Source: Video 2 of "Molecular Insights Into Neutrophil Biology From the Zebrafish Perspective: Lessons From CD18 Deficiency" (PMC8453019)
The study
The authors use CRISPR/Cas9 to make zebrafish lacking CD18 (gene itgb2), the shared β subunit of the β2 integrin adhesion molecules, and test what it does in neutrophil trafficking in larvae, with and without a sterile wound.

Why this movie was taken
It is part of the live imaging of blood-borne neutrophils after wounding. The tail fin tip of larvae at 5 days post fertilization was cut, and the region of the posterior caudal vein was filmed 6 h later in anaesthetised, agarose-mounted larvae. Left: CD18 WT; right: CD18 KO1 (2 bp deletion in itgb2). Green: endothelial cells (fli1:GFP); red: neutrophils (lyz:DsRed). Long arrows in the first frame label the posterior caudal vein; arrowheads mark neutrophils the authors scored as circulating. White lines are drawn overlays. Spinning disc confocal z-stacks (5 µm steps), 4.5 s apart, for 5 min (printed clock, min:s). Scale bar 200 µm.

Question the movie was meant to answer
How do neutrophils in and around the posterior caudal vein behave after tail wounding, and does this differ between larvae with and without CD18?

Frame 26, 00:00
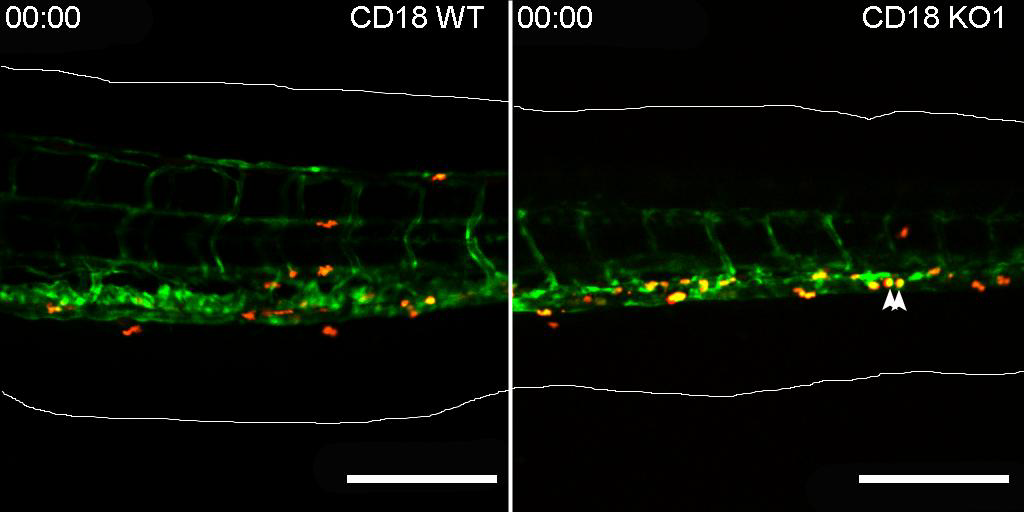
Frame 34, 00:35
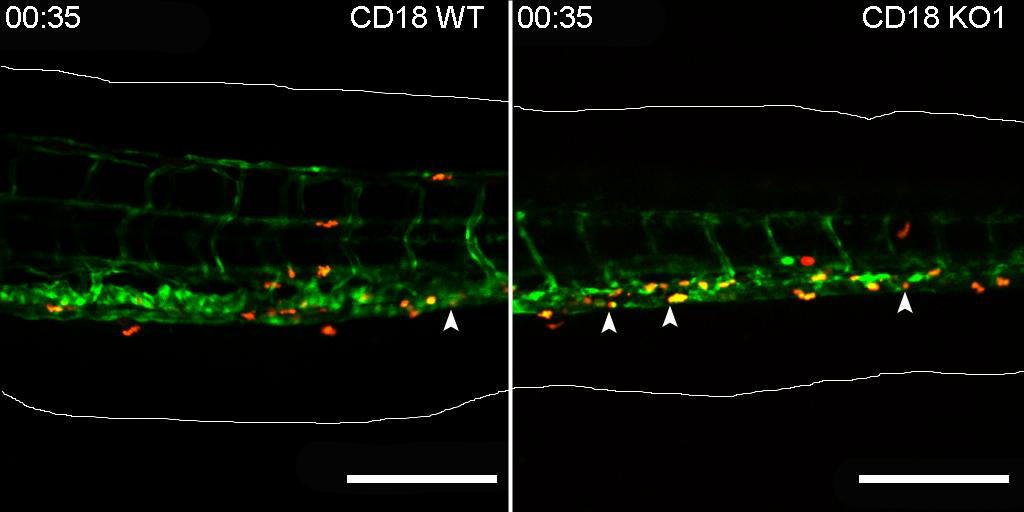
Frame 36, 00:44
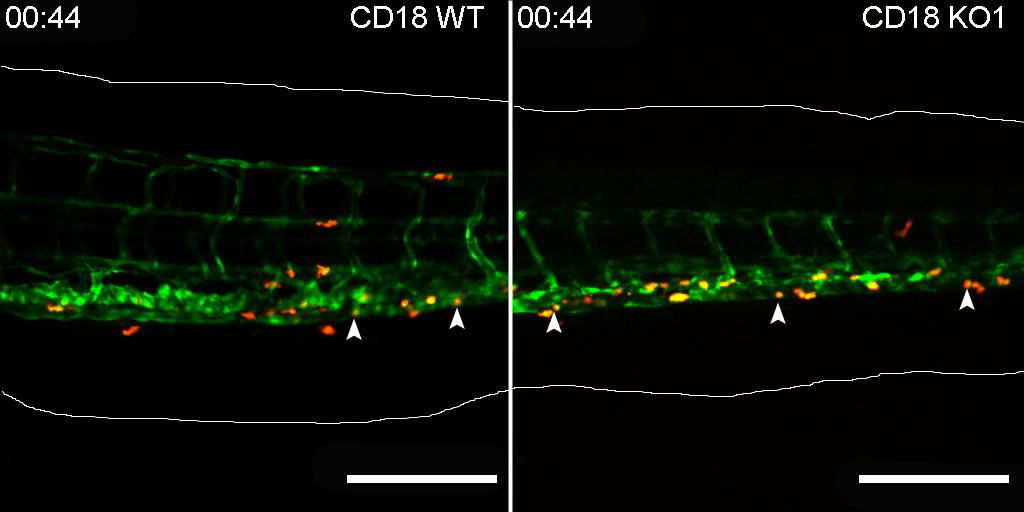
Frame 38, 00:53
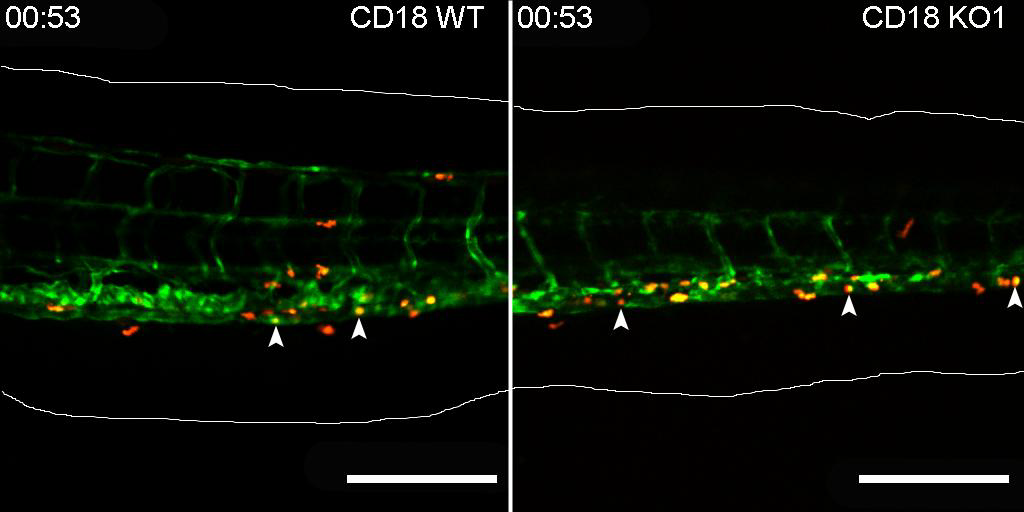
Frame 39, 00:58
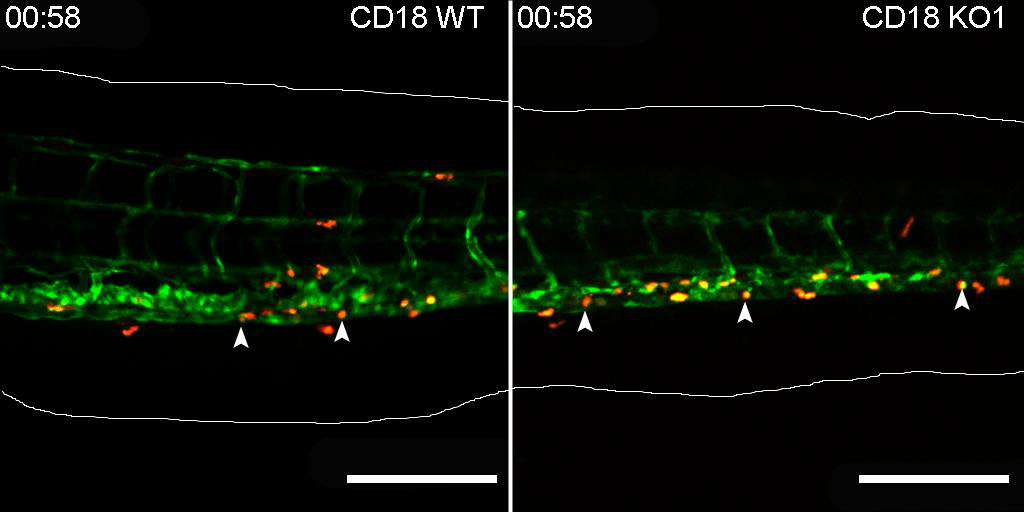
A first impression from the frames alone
The crawling knockout neutrophils cover two to four times more ground than the wild-type ones. Seen: over 5 min the knockout trunk and fin cells shift about 95 and 60 µm (roughly 19 and 12 µm/min), and the wild-type pair about 30 and 25 µm (5–6 µm/min). All four go mostly tailward, toward the cut. Established: leukocytes in three-dimensional tissue can move without integrins. Inference: losing CD18 not only spares crawling but might remove adhesive drag. With two cells per larva, distance from the wound or state of activation could equally explain the difference.

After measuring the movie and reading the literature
Faster knockout neutrophils: a small-sample difference, not genotype
In one wounded larva of each kind, two neutrophils lacking CD18 crawled about two to four times farther than two normal ones, but one of three normal neutrophils tracked in the companion movie of unwounded larvae crawls just as far, and the paper's counts of dozens of unwounded cells find no speed gain without CD18.

The test that would settle the matter, tracking many extravascular neutrophils in wounded larvae matched for distance from the cut, cannot be run here. What can be checked is whether the difference exists and whether it needs a genotype to explain it.

It exists. The knockout trunk and fin neutrophils end 97 and 59 µm from where they began, the wild-type dorsal and fin cells 32 and 26 µm, and all four go tailward. The tissue hardly slides: horizontal shifts are about 1 µm, and stationary neutrophils move 2-8 µm. Scale bars match and no frame repeats.

The reading that losing CD18 removes adhesive drag is not supported. The comparison is 2 against 2 cells in one larva each. With the cells that were left out, 3 of 5 knockout and 2 of 7 wild-type cells move more than 20 µm. The trend remains (p = 0.06), but cells in one larva are not independent. Movers are bursty: the wild-type fin cell idles for three minutes and then runs at 19 µm/min, a knockout-like pace, while the knockout fin cell has slow minutes at 2 and 7.

In the companion movie of unwounded heads, 1 of 3 wild-type cells averages 18 µm/min and shifts 43-114 µm in five-minute windows, as far as the fast knockout cell here. The other two wild-type cells average 9-10 µm/min, and the three knockout cells about 8, 9 and 14. The paper's larger sample agrees: 6.2 µm/min in wild type against 5.2 in the knockout, at least 84 cells, and no difference for a second allele.

Some measurements go the other way. The knockout trunk cell, at 19-21 µm/min, is faster than every cell plotted in Fig 2B, and its best minute, 31 µm/min, exceeds the largest step, 27, read from five of the companion movie's tracks. All of those comparisons are unwounded heads; the paper's wound figures show only counts at the wound and in the blood. A wound-specific gain, or a larva cut or mounted differently, therefore remains possible, the latter somewhat more so.

Integrin blockade leaves human neutrophil migration in matrix unchanged; faster 3D migration after breaking the β2-integrin link is reported for dendritic cells. The nearest paper is the source itself, and what it leaves open is only the wounded trunk and fin.

The displacement is confirmed; its cause is untested, ordinary variation is the likeliest account, and the finding deserves a low score.

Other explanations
1. The two larvae differ in axial level, distance from the cut, or strength of the wound signal. Not excluded, about 13% as the main cause. For: movers go tailward in both and the fastest KO cell outruns unwounded cells. Against: nothing measured; the wound is outside the field.
2. Loss of CD18 removes adhesive drag, perhaps only after wounding. About 5%. For: the direction of the difference (2 of 2 KO cells above 2 of 2 WT cells); a review reports faster 3D migration of dendritic cells with the β2-integrin/kindlin-3 link broken. Against: equal speeds in unwounded KO1 and KO2, no KO gain in Video 1, and integrin blockade that leaves neutrophil migration in matrix unchanged in one in vitro system. Adhesion or drag was not measured anywhere.
3. Drift, scale or frame artefact. About 2%. Horizontal drift at most 1.2 µm; bars agree.
4. Selection of cells by the first reader contributes but does not explain it: the trend persists with the left-out cells.

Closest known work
Nearest: PMC8453019 (opened; source paper): same mutants and measure, unwounded head, no gain in speed. Left over as new: speed after wounding in trunk and fin, here 2 v 2 cells.
PMC4338182 (opened in passages): β1, β2 or β3 blockade did not modify human neutrophil migration in the subendothelial matrix; cites integrin-null granulocytes moving normally in gels. In vitro antibody block.
PMC9072638 (opened in passages): review; integrin-independent 3D leukocyte migration; faster 3D migration of dendritic cells with the β2/kindlin-3 link broken. A different cell.
PMC6389632 (opened in passages): review; integrins can in some cases restrict leukocyte migration in tissue, shown for dendritic cells.
PMC7917198 (opened in passages): tracks distant neutrophils going to a tail wound in WT, tlr2 and myd88 larvae. Not an integrin mutant.
PMC9038224 (opened in passages): review of amoeboid neutrophil migration; cites Lämmermann 2008 (original not opened).

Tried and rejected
Drift by green-channel registration: too small horizontally; the up to 4 px vertical shift in KO may partly reflect drawn arrowheads. Repeated or spliced frames: none in the time lapse. Scale mismatch: 150 v 153 px, negligible. Two runs failed part-way (library argument; wrong seed) and were repeated in a check. Video 1 was measured three ways: skeleton length, circles read by eye for five tracks, one only for 6 min, and red-signal tracking of all six. They agree for the fast WT cell (17-18 µm/min) and the KO yellow cell (13-15). Red tracking lost the KO yellow cell in its last 2 frames, and missed 2 frames and the start of the KO magenta cell. The fast WT track runs along green vessels; I took the authors' word that it is interstitial. Searches found no other study of neutrophil speed in itgb2-mutant zebrafish.

